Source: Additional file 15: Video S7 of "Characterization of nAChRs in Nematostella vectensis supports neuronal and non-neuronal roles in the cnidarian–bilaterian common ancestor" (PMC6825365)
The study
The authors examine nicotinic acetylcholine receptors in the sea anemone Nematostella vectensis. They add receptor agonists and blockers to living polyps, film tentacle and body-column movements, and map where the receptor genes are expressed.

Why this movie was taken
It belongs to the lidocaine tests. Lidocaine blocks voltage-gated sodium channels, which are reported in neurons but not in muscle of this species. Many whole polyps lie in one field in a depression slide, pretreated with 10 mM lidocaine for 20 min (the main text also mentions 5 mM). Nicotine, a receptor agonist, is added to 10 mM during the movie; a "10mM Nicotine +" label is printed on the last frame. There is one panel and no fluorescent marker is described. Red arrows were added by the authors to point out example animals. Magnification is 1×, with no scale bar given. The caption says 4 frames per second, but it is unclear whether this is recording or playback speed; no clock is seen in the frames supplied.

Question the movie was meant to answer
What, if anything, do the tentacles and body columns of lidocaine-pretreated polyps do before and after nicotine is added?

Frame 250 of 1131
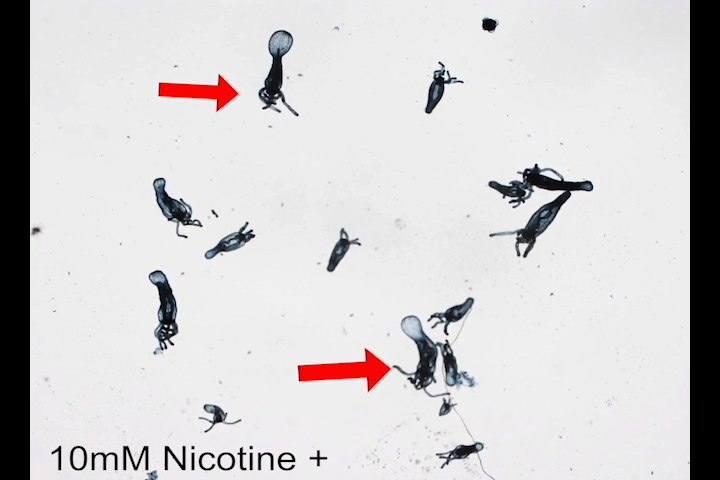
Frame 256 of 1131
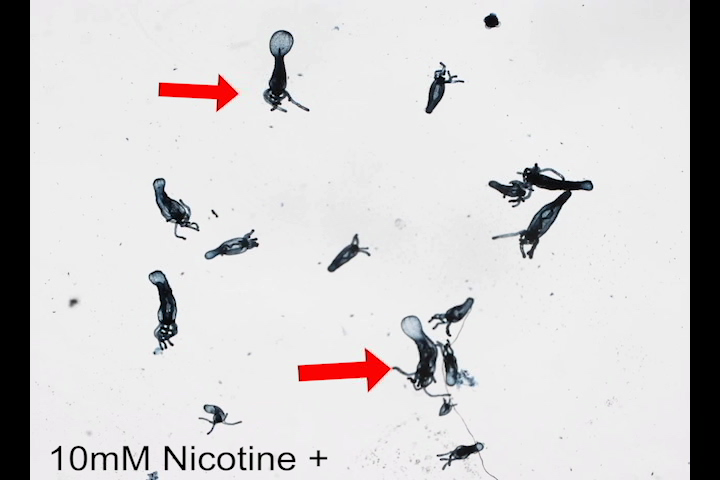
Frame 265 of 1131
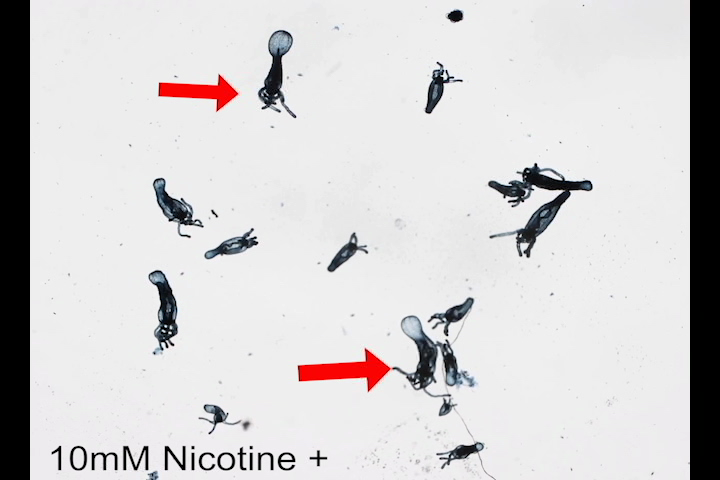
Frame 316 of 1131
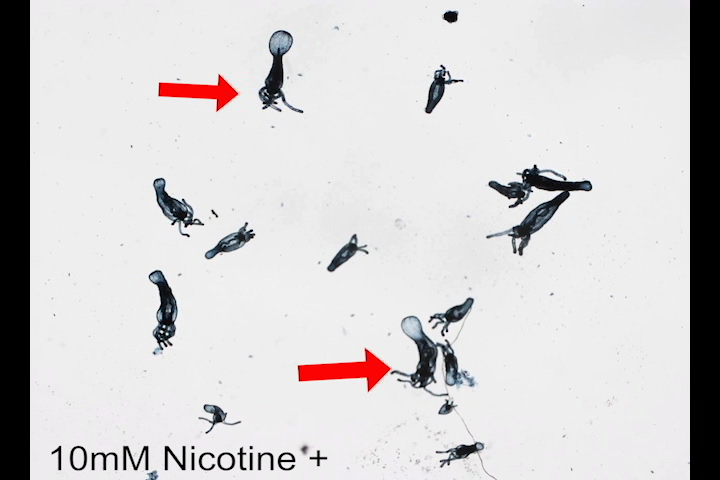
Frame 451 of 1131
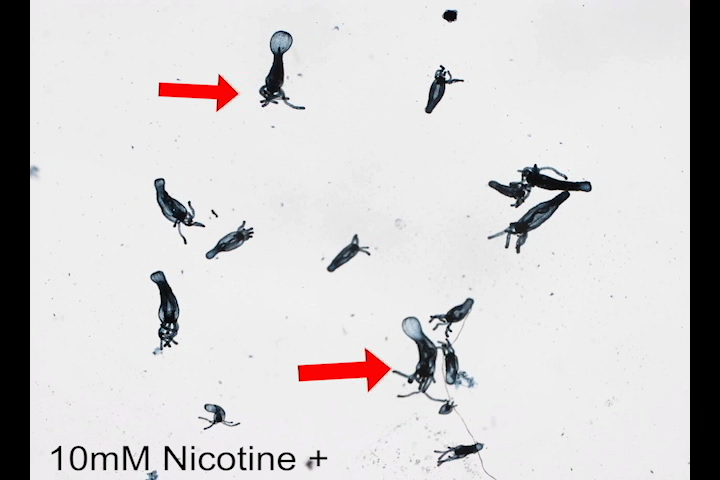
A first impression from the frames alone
One polyp swings its whole column abruptly after nicotine while its neighbours stay put. Seen: in frame 354 the pale polyp's column edges and downward tentacles are split into a comb of two interleaved positions. The two polyps beside it have clean edges. One tentacle of the lower marked polyp looks slightly doubled in the same frame. By frame 386 the pale column lies at a somewhat shallower angle than in frame 316, with its foot still in place. Inference: the comb mixes two successive pictures, so its offset records a real jump between them. It falls well after the strong stirring, and neighbours within a body length do not share it, so it may be active one-sided longitudinal contraction. It could be a leftover response to nicotine under lidocaine, spontaneous activity, or a foot losing grip in a weak eddy. The notes report this turn only as slow.

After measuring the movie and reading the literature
Comb edges are video artefact; swing is slow
The apparent sudden swing of one anemone comes from how the video was converted, which interleaves two pictures once per second of playback; the animal was really turning slowly, about one degree per picture, after being pushed when nicotine was added.

No movie of lidocaine alone or lidocaine plus medium exists among those supplied, so the cause of the turn described below cannot be tested. What can be tested is whether it was abrupt, and it was not.

The finding was that one polyp, pretreated with lidocaine and then given nicotine, swings its column suddenly near frame 354 while its neighbours stay put. The picture behind it is real: at frame 353 the pale polyp's edges are split into a comb, the two beside it are clean, and the column later lies shallower.

The file plays each picture for about 7.5 frames, and every 30 frames one frame carries two pictures on alternate rows. In 37 of 37 such frames, even and odd rows match opposite sides of the change. They occur before and after nicotine and mark whatever was moving: other tentacles early, the pale polyp at 233 to 353, its neighbours at 413. A comb cannot tell a jump from a slow drift.

I fitted the rotation of this one column between clean pictures. Before nicotine no step exceeds 0.65 degrees. During the addition the column is moved 2 to 5 degrees per picture, back and forth once, while other polyps are displaced too. From 269 to 359 it turns 0.6 to 1.2 degrees per picture, then stops by 375. The combed step is 0.66 degrees; 8 of the other 11 in this run are larger. The column does not shorten in the fit. A simpler axis measure showed no turn after 315 and a foot track suggested shortening; both had tracking faults.

The slow turn is about 10 degrees between 269 and 367. Of 12 dark objects, one of them debris, only the right-hand group keeps moving then. I lean to a displaced, foot-pinned body settling and rolling. The turn's near-pause at 277 and renewed speed speak against simple settling, and slow active bending stays possible. In lidocaine plus acetylcholine, 4 of 14 objects also keep moving after the flow rings have largely faded, none before addition. That measure includes tentacles. It suggests that slow movement after an addition is not special to nicotine, without saying whether it is active.

The paper scores contractions, not column angle; about 12% tentacle contraction remains under lidocaine plus nicotine (Fig. 4P), and nicotine never shortened the oral-aboral axis. Nothing here contradicts that. Searches found no closer case.

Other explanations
Slow active bending despite lidocaine (about 35%): for, only this object of 12 moves on, it speeds up again after a pause, exceeds its baseline, and sustained motion also occurs in 4 of 14 objects under lidocaine + acetylcholine; against, no tentacle retraction or shortening (fitted scale drifts up about 3% from 277 to 381), bending and rolling not separable at this scale. The deciding test, lidocaine-only or lidocaine + medium, does not exist among the paper's movies.
Weak local eddy on parts off the bottom (about 10%): for, follows stirring; against, neighbours near their floor; bottom particles cannot test flow higher up, and tracking of free debris failed.
Abrupt contraction at 353 (below 2%): not seen at the picture rate; a twitch shorter than one picture that fully recovers cannot be seen.
Camera or stage movement (below 1%): nearby bottom particle moves no more than 0.07 px.

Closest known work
Nearest opened: PMC6825365 (source): same movie; suppressed tentacle and radial contractions under lidocaine; no column turning described. Left beyond it: one slow turn of one polyp, cause untested. PMC4088927 (opened, selected passages): longitudinal parietal and retractor muscles in each of eight mesenteries, the anatomy a one-sided bend would need (inference); no drug test or swing in the passages read. PMC5698334 and PMC10396340 (not opened, search abstracts only): spontaneous body contractions in Hydra, a different animal and movement. Searches in checks gave no paper on this movement under lidocaine and nicotine.

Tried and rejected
Thresholded mask orientation: broke where tentacles or the neighbour cut the mask; large angle spikes are failures. Row-centroid axis: goes against the fit, reading 44-46 deg throughout 315-381, but over a fixed row band that takes in the oral disc as the body moves; not trusted. Foot template slid along the edge, so its lengths (48 falling to 39 px, which would look like shortening) were discarded. Free-debris tracking lost the specks; no flow speed is claimed. First flow run crashed. A first late-motion count in lidocaine + acetylcholine gave 5 objects of 20, but its window overlapped the flow rings and may have included arrows; replaced by a check. The large moves in a check (11 of 792 animal-steps, all at 134-156) used a strict threshold and miss the slower later motion in a check. Both neighbours make a one-step move at 411-419 (1.0-1.2 px; combed at 413), about the size of the pale polyp's steps.

